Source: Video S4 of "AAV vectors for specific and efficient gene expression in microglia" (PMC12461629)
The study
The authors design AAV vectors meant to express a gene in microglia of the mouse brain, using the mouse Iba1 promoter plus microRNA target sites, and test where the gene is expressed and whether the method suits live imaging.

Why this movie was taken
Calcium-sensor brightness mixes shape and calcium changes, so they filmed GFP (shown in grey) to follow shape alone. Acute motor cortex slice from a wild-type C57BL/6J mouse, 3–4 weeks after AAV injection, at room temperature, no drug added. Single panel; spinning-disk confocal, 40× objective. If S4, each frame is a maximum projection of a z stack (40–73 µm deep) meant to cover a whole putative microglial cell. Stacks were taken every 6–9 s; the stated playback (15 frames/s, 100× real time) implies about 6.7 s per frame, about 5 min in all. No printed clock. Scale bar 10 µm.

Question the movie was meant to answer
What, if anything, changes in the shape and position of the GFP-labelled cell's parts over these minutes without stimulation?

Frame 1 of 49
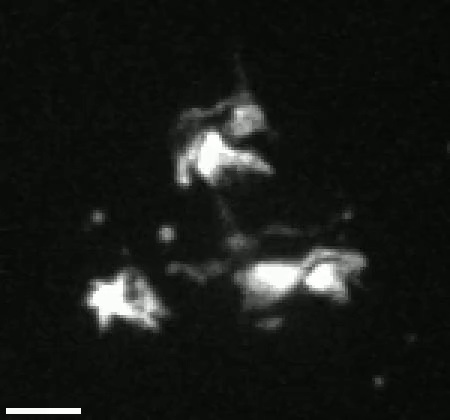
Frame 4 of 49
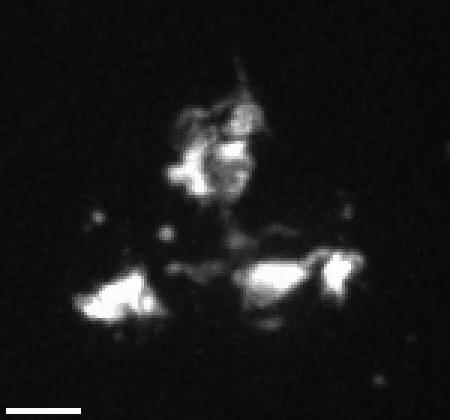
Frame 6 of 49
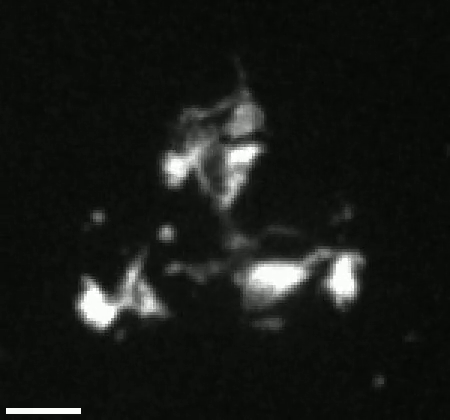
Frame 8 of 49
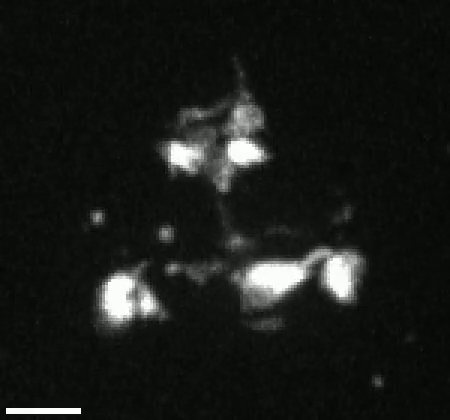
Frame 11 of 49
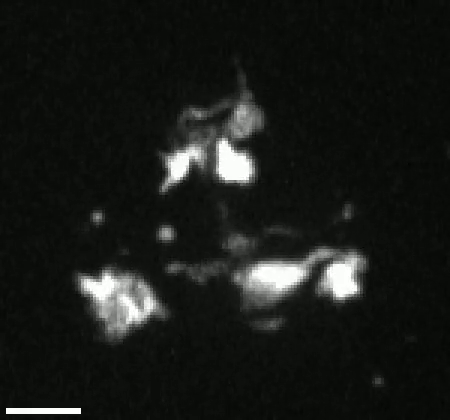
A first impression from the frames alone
Most of the GFP-filled area sits in soma-sized ruffling heads on thin stalks, instead of a branched arbor. The frames show three irregular heads, each comparable in projected area to the block that may be the soma. They reshape at nearly every step, while the block, thin strands and spots hold position. From established knowledge, surveying microglia usually have thin branches that change by a few µm/min, and actin dynamics slow on cooling, so large sheets shifting by several µm per stack at room temperature are unusual. Inference: this could be a slice-activated or AAV-activated state, a border or perivascular macrophage, or a specialised process end that stores membrane. The background does not predict this form.

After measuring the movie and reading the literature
Broad, restless ends on one slice microglia
In one of four filmed fields of presumed microglia in mouse brain slices, about two thirds of the visible cell area sits in three broad ends that reshape every few seconds while the presumed cell body stays still.

The tests that would settle cause and identity (marker staining, uninjected slices, warm recording, raw stacks) cannot be run from these files. What can be said is descriptive, and the strong form rests on 1 of 4 z-projected fields.

Surveying microglia normally show fine branches. Here the cell the authors call putative microglia shows a still block, a few faint strands and three broad restless ends. Figure S5A contains the same cell, so the movie is Video S4 at 6.7 s per frame.

The first reader was mostly right about the pixels. The ends hold about two thirds of the thresholded area, and two of three exceed the block in size (71, 64 and 39 against 49 µm²). They keep 69-79% overlap from one frame to the next, the block 94%. A static image with high-frequency noise gives 98%, and spots barely move, so this is shape change. "On thin stalks" holds clearly for one end of three. The lower-left end has no visible link and may belong to another cell. No hidden arbor appears at fivefold gain.

Two measurements go against calling it unusual or general. First, the apparent 7-14 µm/min depends on fast sampling: at 47 s it falls to 2.0-4.5 µm/min, near the 2.4 µm/min published for basal tips sampled every 45 s. Second, other cells of the study differ. The share of area both broad and mobile is 0.46-0.53 in S4, 0.26-0.28 in S5, and only about 0.1 in S7 and S8 before ATP. S5 ends do churn beside still somata, and S3 has one isolated churning end. The paper says motility varies among cells.

The likeliest account is therefore ordinary basal motility, at the extreme of a range, perhaps on an arbor simplified by slicing. Slices rested over an hour, and slicing is known to remove about 80% of process endings within 1-2 h. That slicing is the cause here is inference, and the calm S7 and S8 cells show it is not sufficient. AAV effects, macrophage identity and phagocytic cups remain untested.

The paper circles these three ends and marks the block as cell body. Figure 6 does not show the pattern. I found no end size, share or speed in the passages read. The nearest opened result is phagocytic cups on shortened processes of injury-activated spinal microglia. What is left as new is a measurement of one field: a caution that GFP microglia in slices can look unlike surveying cells.

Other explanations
AAV- or injection-induced reactive state (about 12% as main cause): the paper says injection can cause ramified-to-amoeboid change that subsides within 3 weeks. Every cell is injected, so untestable here; calm S7 and S8 cells argue against a uniform effect.
Border or perivascular macrophage (about 10%): Iba1-driven expression would allow it, and S4 has no ramified arbor. Similar ends on branched S5 cells argue against needing it. No marker in the live movies; untested.
More than one cell or cut-off fragments in the projection (about 25% for the lower-left end; about 10% for two or more ends): no visible lower-left link. Raw stacks needed. If the lower-left end is excluded, the remaining two ends hold about 43% of the total area, or about 57% of the area without it (from a check shares).
Phagocytic cups (about 20%, may overlap with the main account): ring-like outlines by eye near frames 3-5, 26, 31-32; no cargo label; not measured.
Drift, brightness or display artefact (under 3%): contradicted by still spots, block and the static null.
Hidden fine arbor: not seen at gain x5; not excluded.

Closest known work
Nearest: PMC7250868 (opened at keyword passages). Two-photon ex vivo spinal cord slices; microglia near injured motoneurons have shorter processes, larger bodies and repeatedly form and retract phagocytic cups over about 4 min. Same: broad transient process ends on shortened processes. Differs: nerve injury, spinal cord, about 1 min sampling. Left as new: only the count for one cortical field, that about two thirds of area sits in three ends reshaping at 6.7 s steps.
PMC11208608 (opened at keyword passages): slicing alone makes microglia lose endings and become more spherical; no large mobile ends in passages read.
PMC4634193 (opened at keyword passages): acute hippocampal slices, basal tip speed 2.4 µm/min at 45 s sampling; soma 42 µm² control, 74 µm² after seizures. Same speed range as S4 once subsampled; differs in form.
PMC11604457 (opened at keyword passages): fewer branches but slower processes after 4 h.
PMC13296839 (opened): ATP/Aβ-driven process redistribution; different trigger.
PMC5964317 (opened): synapse nibbling; not close.

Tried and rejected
Unusual speed: rejected; rates fall about threefold at 47 s sampling. Generality: rejected; S7 and S8 broad ends are calm, overlap 0.84-0.95. Drift and brightness: rejected. Noise: static null gives overlap 0.96-1.00 and advance 0 in all four projected movies, but it contains only high-frequency noise and cannot model axial movement or stack-to-stack blur. Threshold dependence: share stays 62-72% at 40-130. Hidden arbor: none at gain x5.
Weak points of the measures: S7's soma itself scores 0.69 µm per frame, as much as its largest end, so S7 edge advances are near that movie's floor. S3's soma scores 14 µm/min at 2 s sampling, so S3 speeds were not used. S7 and S8 pre-ATP windows were shorter (40 and 30 frames against 49), which lowers their mobile share somewhat. Whole-frame turnover was weakened by the ATP label in S7; a check masks it. Display scaling differs among movies. No useful hit for perivascular macrophage motility in slices; PMC5715783 unavailable.

